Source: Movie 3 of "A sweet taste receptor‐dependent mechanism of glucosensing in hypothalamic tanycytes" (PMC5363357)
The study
The authors image calcium in acute slices of rodent hypothalamus to test how tanycytes, glia-like cells lining the third ventricle, detect glucose and non-nutritive sweeteners.

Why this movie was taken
Most slices were coronal; a few were cut parasagittally to view the apical surfaces of tanycyte cell bodies at the ventricular surface. Tanycytes were stimulated with glucose or the sweetener rebaudioside A (RebA), normally by brief puffs from a glass pipette. Which one was used here is not stated; nor is rat or mouse. Colour is probably pseudocolour of the calcium indicator Fura-2 (340/380 nm ratio); no colour key is given. If this is really Movie 3 of the text, the indicator would be GCaMP3 in mouse tanycytes. Single panel; drawn grey lines at lower left probably mark the pipette. Frame interval, puff time and scale are not given.

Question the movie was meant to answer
Does calcium change across the tanycyte surface during the recording, and if so when and where?

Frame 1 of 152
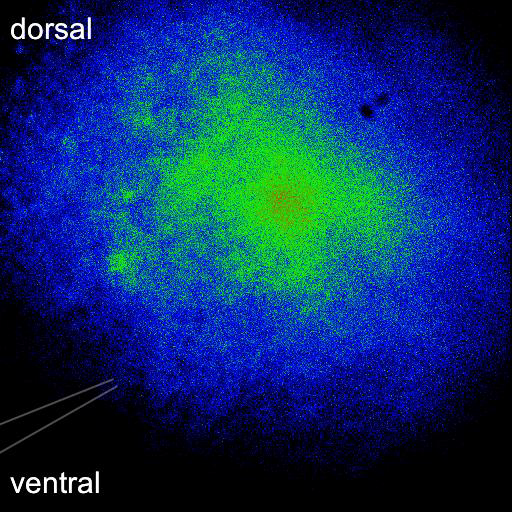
Tanycytes line the wall of the third ventricle as a continuous sheet, and here we look face-on at their apical surfaces, the side that normally meets cerebrospinal fluid. Each cell sends a long basal process into the hypothalamic tissue behind, out of view, so the sheet is well placed to sample glucose in the fluid and pass information to nuclei that control feeding. Earlier work showed that glucose makes tanycytes release ATP, which acts on P2Y1 receptors (PMC6476911) and drives calcium waves that depend on internal stores (PMC4511346). This study asks whether sweet taste receptors help detect the stimulus, using glucose or RebA. The pipette, apparently drawn near the ventral edge, would deliver the puff locally.

Most of the sheet is probably at rest, although one frame cannot establish that. The indicator signal forms a broad, smooth dome without a front or a focus at the pipette tip; uneven illumination or dye loading could produce it, so I would not read it as a calcium gradient. A tighter peak sits on the dome at mid-sheet and may be a group of cells already raised. A few small brighter patches on the pipette side may be cells or clusters with more indicator or higher resting calcium; only later change can separate these.

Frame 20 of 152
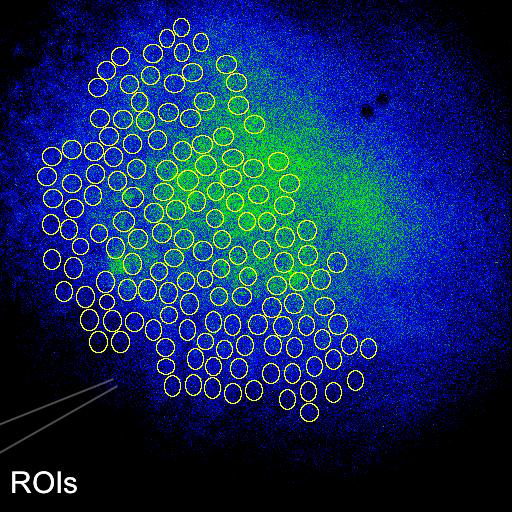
Individual tanycytes or small clusters are probably raising calcium briefly on their own, while the sheet as a whole shows no spreading response. The mid-sheet peak of the opening frames subsides by about frame 7, and a second, tighter focus appears a short way toward the pipette side at frame 3 and is gone by about frame 6. At half height it is two to three outlined cells wide, so a few coupled cells may fire together, or scattered light may enlarge one cell's signal. Smaller groups then brighten at scattered sites: the dorsal margin at frames 8–9, the ventral edge on the pipette side at 10–11, the outer margin away from the pipette at 11, the pipette-facing edge at 15 and the dorsal flank at 17.

The sites are far apart and follow no order of distance from the pipette tip, and none recruits the surrounding sheet, which fits spontaneous store release better than a puff, although the puff time is unknown. The broad dome persists and may still be uneven loading or illumination. The small patches nearer the pipette also persist, suggesting mostly static differences. The outlines mark cell-sized regions chosen for measurement, not a response.

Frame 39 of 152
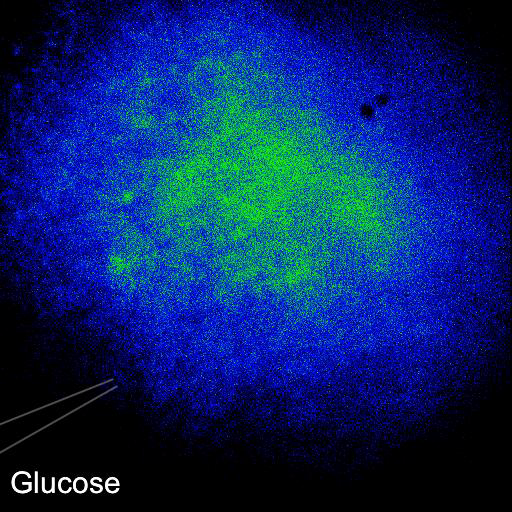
The tanycytes do nothing new in this stretch, because from frame 22 the movie shows the opening sequence a second time. Frames 22–39 match frames 2–19 down to the noise, apart from the drawn outlines and labels. The raised mid-sheet group at frame 22 and the focus on its pipette side at frame 23 are therefore the same discharges already described, not a second round, and they say nothing about whether these cells fire repeatedly. The sheet has been sampled at rest only once, for about twenty recorded frames, with brief, scattered local transients.

The one addition is at frame 21, just before the sequence restarts, where a group of cells at the ventral edge begins to brighten beneath the outlines; the replay interrupts it before its course can be followed.

The glucose label is on from frame 37, identifying the stimulus. Tanycytes nearest the pipette remain low and no front leaves its tip. Since these frames repeat earlier ones, the label here announces the stimulus rather than marking a puff, and no glucose response can be read from this interval.

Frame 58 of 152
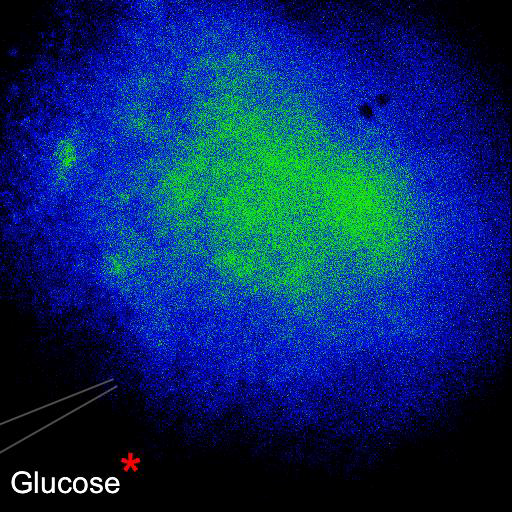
Tanycytes are now firing more often and in more places, probably in response to glucose, with about seven times more sheet newly recruited per frame than before the mark. An asterisk, perhaps marking the puff, is on from frame 42. A cluster at the ventral edge peaks then, but it had begun to rise at 41, so it may be spontaneous. It fades as another group fires close to the pipette at 44–46. A broad rise begins on the side away from the pipette at 46, extends ventrally along that side over 47–48, then eases from 49 and stays partly raised. On the outer margin beyond the dome, on the pipette side, one group fires at 48–49 and an adjacent one at 50–52, the stronger of the two. Another fires at the dorsal margin at 54–55.

The order of sites does not follow distance from the pipette, so simple diffusion from its tip explains it poorly. Within the far side and the outer margin, however, neighbouring cells fire in sequence, which suggests short-range spread. Earlier work suggests ATP acting on P2Y1 receptors, with clusters crossing their release threshold independently; spontaneous firing or mechanical disturbance could contribute. A pipette-side patch I called static brightens briefly at frames 41–43, so its cells are probably active.

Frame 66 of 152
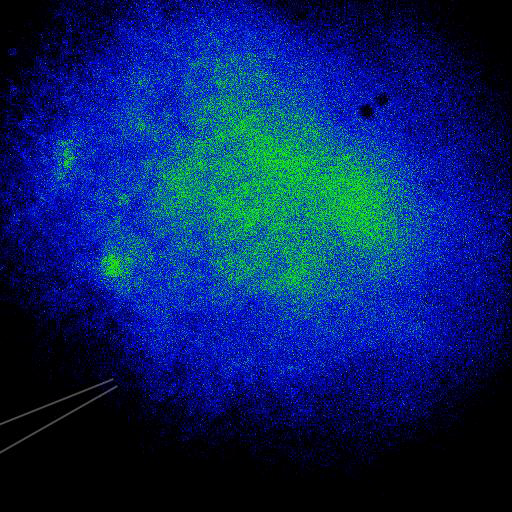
One small group of tanycytes, at a patch on the pipette-facing edge that was already faintly bright at frame 58, now fires the strongest transient of this interval. Calcium climbs between frames 59 and 61, stays near its peak through 62, then falls over the next few frames, leaving a smaller bright core at 66. A fast rise and slower decay fit store release through IP3 receptors followed by pumping back into the stores, probably downstream of P2Y1, though the movie cannot identify the receptor. The signal briefly widens at its peak, but no wave enters the surrounding sheet; the halo could be neighbouring cells or scattered light.

A second group, at the ventral edge about six cell widths from the pipette tip, fires at frame 62. It rises by roughly half as much as the first in a single frame, holds through 63 and is back to its starting level by 65. It lies in dim tissue, so it is easy to miss, but it is a clear local discharge. The dome stays high on the side away from the pipette. The glucose label is gone from frame 60, so activity continues beyond the marked period, as delayed glucose signalling or spontaneous firing.

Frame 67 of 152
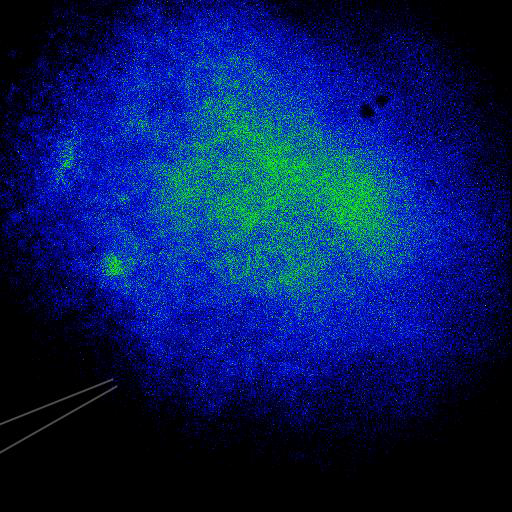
The tanycyte sheet does almost nothing new in this single step. The group that fired around frames 61–62 still holds a small bright core on the pipette-facing edge, slightly dimmer than before, so its cells have probably not finished pumping calcium back into their stores. No neighbouring cells have joined in, which further supports a local event rather than a spreading wave.

The signal also falls across the whole sheet at once, about ten times more than the usual shared change between frames. Dim and middling tissue loses most and the bright dome least, with no front and no site spared. A loss this simultaneous, reaching every margin, is more likely a change in illumination, background or focus than tanycytes lowering their calcium together. For the same reason, the core's slight dimming cannot be credited to calcium clearance from this frame alone. The dome remains highest on the side away from the pipette.

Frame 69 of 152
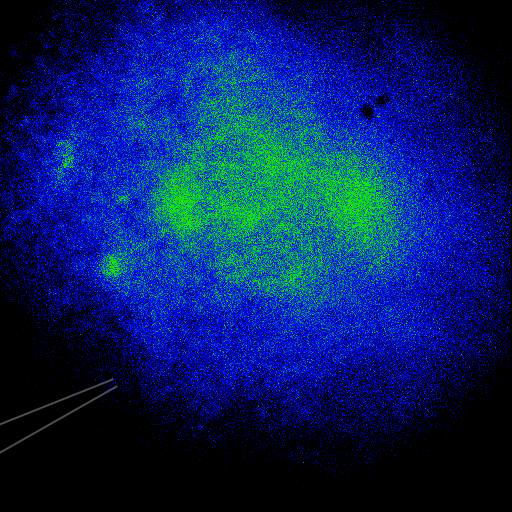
A new group of tanycytes, on the pipette-facing flank of mid-sheet, abruptly raises its calcium. These cells show no build-up at frame 68, yet by frame 69 they form a compact focus about three cell widths across and at least as strong as the long-standing peak on the far side of the dome. So sharp a rise fits a release threshold being crossed, probably IP3-driven discharge of internal stores, perhaps shared among a few coupled cells. An earlier transient arose in this same general region, about three cell widths away, so neighbouring cells here may be prone to fire.

The group that fired around frames 61–62 probably did not trigger this one: its small core persists, but the tanycytes between the two stay low and no front crosses them. With the glucose label gone, delayed signalling and spontaneous firing both remain possible.

The whole sheet also brightens together, undoing most of the shared fall of frames 67–68. That reversal favours illumination, background or focus over a shared calcium change; the new focus rises more than three times as far.

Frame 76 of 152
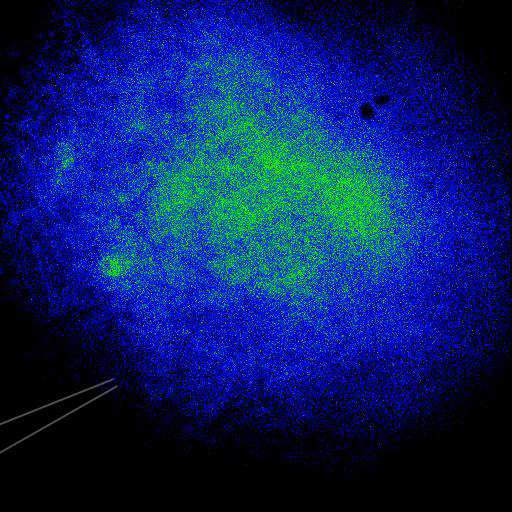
The tanycytes that fired at frame 69 clear their calcium quickly: the focus has weakened by frame 70, has largely merged into the dome by 71 and stays low through 76. A discharge this brief fits a short burst of store release ended by channel closure and pumping back into the stores. No front leaves the group as it fades, so the event stays local.

Two other groups discharge weakly at distant sites. Cells near the ventral margin on the side away from the pipette brighten at 70–71 and fade by 72, and a small group on the dorsal part of the pipette-side margin appears at 76. Between these the sheet is quiet, and the dome's far side holds steady within noise. Scattered firing separated by quiet tissue fits independent store release, now well after the glucose label has gone.

The small core on the pipette-facing edge persists almost unchanged. Beside such fast recovery, my explanation of unfinished clearance looks weaker; high resting calcium, repeated release or uneven indicator loading is at least as likely.

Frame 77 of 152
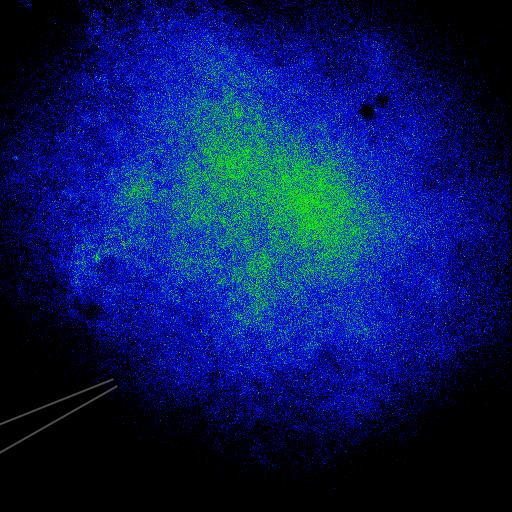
The tanycyte sheet has probably moved or been re-recorded here, so this step is not a calcium response. In one frame the whole pattern changes: the high-signal focus away from the pipette, the mid-sheet peak and a patch on the near flank all reappear at roughly the same spacing, displaced toward the pipette side. Calcium spreading from cell to cell would advance from a source rather than carry separate patches along together. A cut between recordings, slice movement or refocusing fits better.

The two small dark spots stay put, so they probably belong to the optics. The dome shifts against them, which makes fixed uneven illumination a weaker explanation for it and favours indicator loading, tissue shape or resting calcium.

The compact core on the pipette-facing edge is gone, with only faint, uneven signal near there. Because its cells can no longer be matched with confidence, the loss does not show calcium clearance. This frame is best taken as a new baseline.

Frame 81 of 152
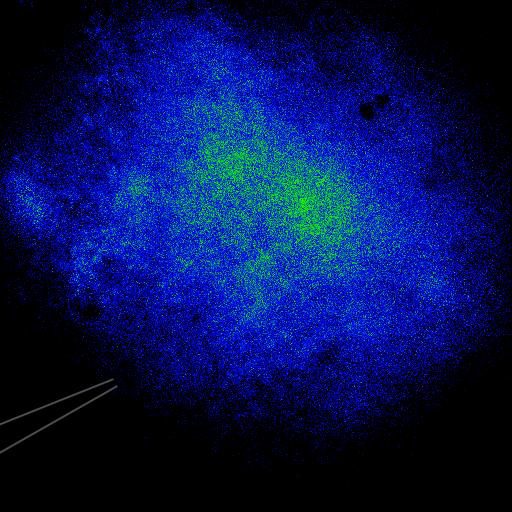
Two groups of tanycytes on opposite sides of the sheet fire local calcium transients. One lies at the outer margin, beyond the flank nearest the pipette: its cells are indistinguishable from their dim surroundings through frame 79, more than double their signal at 80 and stand out as an elongated patch by 81. The other, toward the ventral outer part of the side away from the pipette, rises more modestly at 80 and is still raised at 81. The rest of the sheet, dome included, dims in that last frame, so brighter illumination cannot explain the rise. Store release in a few neighbouring cells is the likeliest cause. The tissue between the two stays low and no front leads from the pipette tip, so this again looks like local firing. Without a stimulus mark, glucose-driven and spontaneous activity cannot be separated.

The dome and flank patches hold their positions from 77 onward, supporting a single displacement or cut then. The shared dimming is probably flicker. Whether either group includes cells that fired before the shift is unknown.

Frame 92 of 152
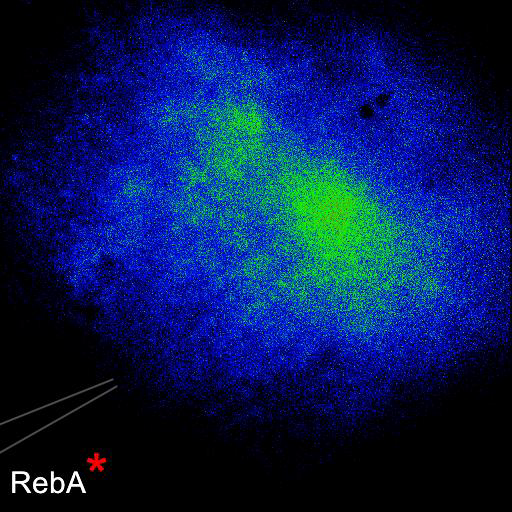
Tanycytes are probably responding to RebA, with local transients followed by a broad calcium rise on the side away from the pipette. The outer-margin transient has mostly faded by frame 83. A mid-sheet group on the pipette-facing flank starts at 85, peaks at 86 and fades by 88, before the asterisk appears, so it is better read as spontaneous. As the asterisk comes on at 88, a small group on the dorsal flank brightens, peaking at 89; neighbouring cells nearer the dorsal margin join at 89, peak at 90 and fade by 92. The far-side rise begins at 91 and extends toward the outer edge by 92.

Tanycytes nearest the pipette stay low, so no wave has spread from its tip. A similar far-side rise followed the glucose asterisk, suggesting shared signalling downstream of both stimuli, perhaps ATP acting on P2Y1. RebA is non-nutritive, which would favour sensing without glucose metabolism, but the movie cannot identify the receptor, and puff pressure or tissue movement could also contribute. The new label strengthens the idea that frame 77 began a second recording.

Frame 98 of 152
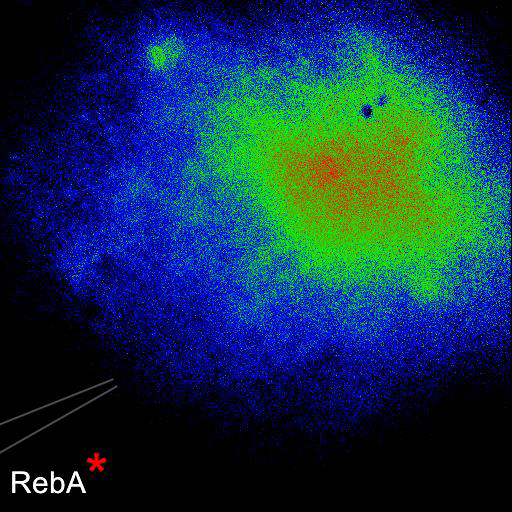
Tanycytes on the side away from the pipette now mount the largest calcium response so far, probably to RebA, and a front starts to move from there into the sheet. The rise reported by frame 92 was only a prelude: its ventral part shrinks at 93–94 while the outer edge stays up. Cells on the dorsal part of the far side rise strongly at 94, and by 95 a broad field is raised almost at once, covering about a third of the visible tissue. It pauses through 96–97, growing only at the outer edge, then at 98 its inner border advances as a crescent toward the pipette side. The sheet near the pipette stays low, so brighter illumination cannot explain the rise.

Many cells rising together and staying high, followed by an advancing border, suggests recruitment from cell to cell, perhaps through released ATP acting on P2Y1 receptors, with continued store release or calcium entry sustaining the signal. Scattered light may broaden the field.

Separate clusters also fire: two on the dorsal flank at 93–94, a narrow dorsal-margin group from 95, and one at the pipette-side dorsal margin at 97–98. The response therefore combines collective spread with scattered local discharge, and its source is not the pipette tip.

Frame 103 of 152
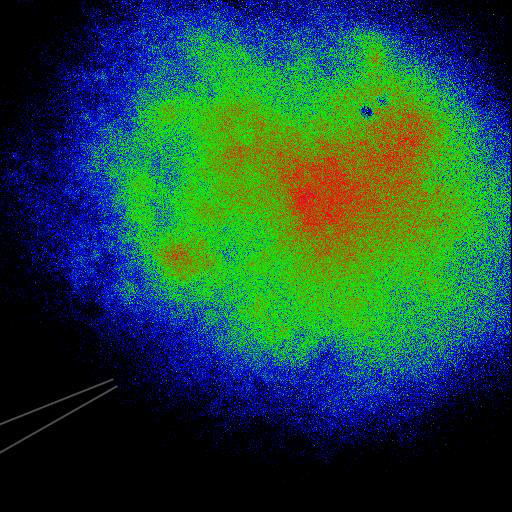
The RebA-associated response becomes a stepwise wave that crosses the tanycyte sheet from the far side toward the pipette. At 99–100 the border of the raised field moves inward by about one cell width per frame and also pushes ventrally. It slows at 101 and slips back slightly at 102, with the field covering about half the visible tissue. At 103 it leaps about six cell widths in one step, recruiting the pipette-facing and ventral flanks and raising the covered share to over 70%. The far-side peak hardly changes, so brighter illumination cannot explain the jump.

Clusters ahead of the border fire early: one on the pipette-side dorsal flank at 100–101, and one deep in the pipette-facing flank at 102, much stronger at 103. They may have helped recruit their neighbours, which would explain the uneven pace. Within the leap, order is too fast to resolve. Tanycytes are strongly coupled through connexin-43 gap junctions, and whether their waves use that route or an extracellular signal such as ATP was unsettled in that work (PMC6275304).

Cells nearest the pipette remain low. Recruitment continues after the RebA label disappears at 102, suggesting self-sustaining signalling or lingering stimulus.

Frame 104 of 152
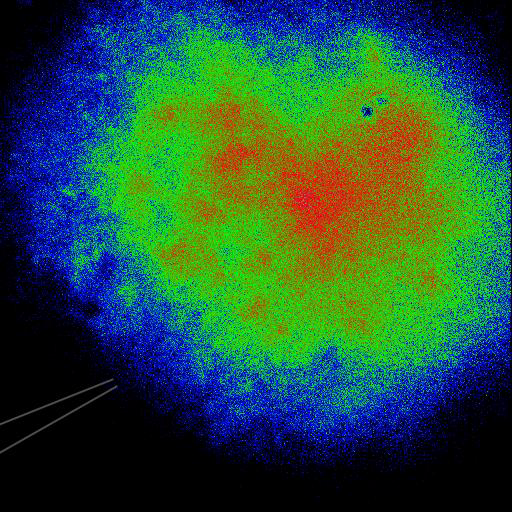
The tanycyte wave moves one step further outward, and calcium is now up in cells along the outer part of the pipette-facing flank, the ventral flank and the previously dim border beyond them. The greatest gain lies just outside the band recruited at 103, and nearly 90% of the visible tissue is now raised, the widest extent so far. Several separate foci, each perhaps one or a few cells, stand out across the dorsal, pipette-facing and ventral flanks. Many cells are therefore probably discharging their own stores, rather than calcium simply diffusing out from the far-side field. A shared signal such as released ATP, or gap-junction coupling, could bring them to threshold in turn.

The core of the cluster that led at frames 102–103 levels off or slips slightly while its neighbours rise. That contrast, along with little gain at the margin farthest from the pipette, argues against brighter illumination. Cells a short way inside the pipette tip begin to rise, while those at the tip itself stay nearly dark, so recruitment still moves toward the pipette rather than away from it, though scattered light may exaggerate its reach.

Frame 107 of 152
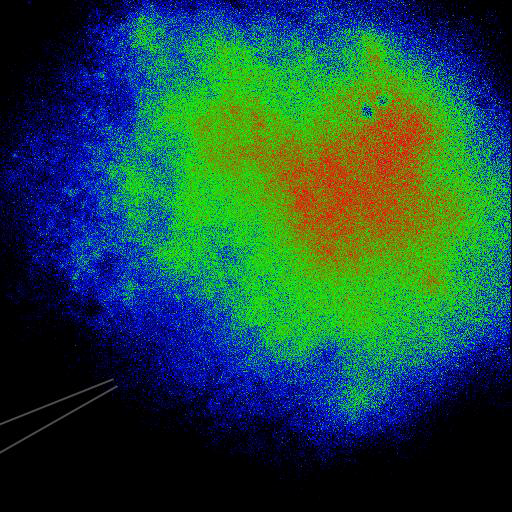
The tanycyte wave reaches the last margins and the sheet passes its peak. At 105 cells at the outer pipette-side margin and a small group right beside the pipette tip brighten for about one frame, so tissue there can respond but is among the last to do so. Elsewhere the pipette-facing flank, which rose over 103–104, loses calcium gradually from 105 to 107, the ventral flank more slowly, and most separate foci merge into an even, lower signal. A fast rise and slower fall fit a shared burst of store release followed by pumping back into stores and out of the cells.

The far-side field fired first yet stays high, easing at mid-sheet but holding toward its dorsal end. Recovery therefore does not simply follow firing order. The far-side cells may keep receiving ATP or calcium entry, while the flanks gave only a brief discharge, though scattered light and display scaling could shape the contrast.

Two groups move the other way: one at the ventral margin and one at the pipette-side dorsal margin brighten through 106–107. Their rise argues against dimmer illumination and suggests local firing continues as the collective response wanes.

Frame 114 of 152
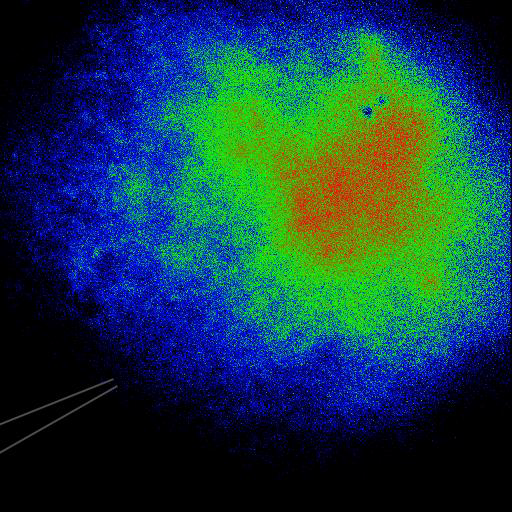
The tanycytes are returning toward rest, and calcium now falls across most of the sheet with no new collective rise. The dorsal-flank cells hold or slightly strengthen through 108–109, then drop by 111 and keep easing, while the ventral flank declines more evenly. Decay over several frames, after a near single-step rise, suggests that pumping back into stores and out of the cells now outpaces release.

The two groups that brightened late were brief: the ventral-margin cells fade at 108 and are nearly gone by 109, and the pipette-side dorsal group disappears by 111. A small pipette-side focus flickers up around 108 and is also lost by 111, so local discharge is dying out with the wider response.

The far-side field shrinks only modestly and stays highest, and a compact spot on its ventral side persists. Dimmer illumination would lower the field and flanks in proportion, so the uneven loss points to real recovery. The far-side cells may still be receiving ATP or calcium entry, but their high baseline could account for part of what remains.

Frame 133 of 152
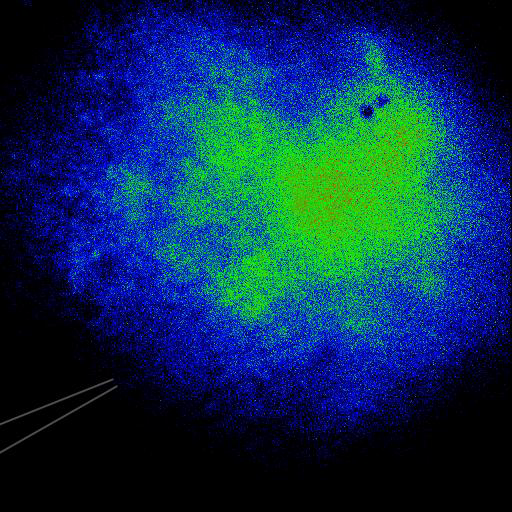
The far-side tanycytes, which stayed high longest, are now recovering too. Their calcium falls smoothly from 114 to 133, leaving a weaker dome with two faint peaks, mid-sheet and toward its dorsal end, although the dorsal end still holds well over half of its rise. Such a slow return suggests that whatever prolonged the signal, perhaps ATP or calcium entry, is fading, so pumping now slightly outpaces supply. The small patch on the pipette-facing flank hardly changes meanwhile, so bleaching or dimmer illumination cannot easily explain the whole loss. The compact spot on the ventral side of the field fades over the same period, so it was probably a slowly recovering group.

Local firing returns against this decline. Cells at the dorsal margin rise at 122, peak at 123 and are gone by 126. A small group on the pipette-side ventral flank fires at 127 and fades by 130. Another, nearer mid-sheet on the ventral flank, is low through 131, starts at 132 and is strong by 133. None recruits the sheet, and each brief rise starts from tissue that had recovered, which could mean groups discharging refilled stores, whether spontaneously or through residual RebA signalling.

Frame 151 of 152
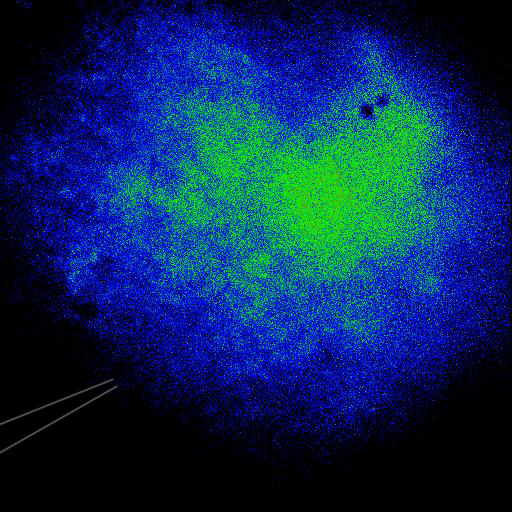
The far-side tanycytes continue a slow, smooth loss of calcium, but recovery is incomplete: by 151 the dorsal part of that side still holds more than half of its peak rise on the display scale, while the flanks are nearly back to their earlier level. Pumping probably only slightly exceeds release and entry there. Bleaching could contribute, but dim tissue on the pipette side changes little, so it is unlikely to explain the whole loss.

Against this decline, separate groups discharge briefly. The ventral-flank group loses most of its signal by 136. An elongated group beside the pipette-facing patch starts then, peaks at 137–138 and fades over 139–141, while dorsal-flank cells beside the dome rise weakly at 136–137. After several quiet frames, a small dorsal group brightens at 149, a strong group on the pipette-side ventral flank flashes for a single frame at 150, and one at the outer pipette-side margin appears at 151. These sites are separated by quieter tissue and no front joins them, which fits independent store release rather than a wave.

Similar events preceded the stimulus labels, so this may be a return to spontaneous firing, although residual RebA signalling remains possible. The lingering dome probably includes uneven indicator or optical signal as well as calcium.

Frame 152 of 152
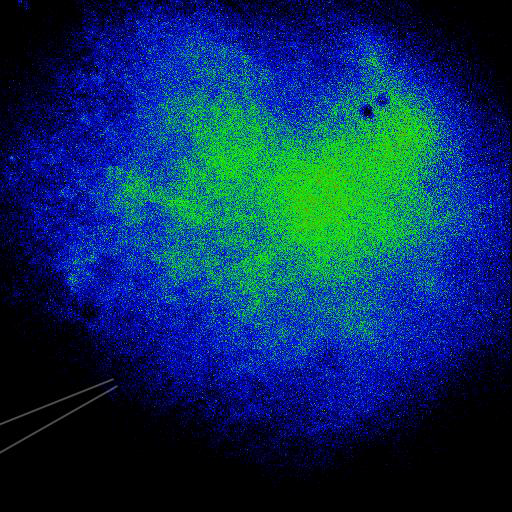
The tanycyte sheet shows no clear new calcium event in this final step. Signal rises over the whole sheet at once, including the dome, its dorsal end, the pipette-facing patch and the ventral flank, with no strong focus or front. Dim and middling tissue gains most and the dome least, the same pattern as the shared steps at 67–69, so illumination, background or focus explains it better than calcium. Small differences between frames 151 and 152 should not be read as cells changing.

The recording therefore ends with most tanycytes near the state that preceded RebA, but not all. Cells on the dorsal part of the far side remain well above their level at frame 81, more than this shared step can account for. Calcium clearance there has not caught up with release and entry, or tissue and focus have shifted. Tissue at the pipette tip is dark again. The remaining dome cannot be divided between resting calcium and uneven indicator or optical signal, and with no further frames a slow late rise cannot be excluded.

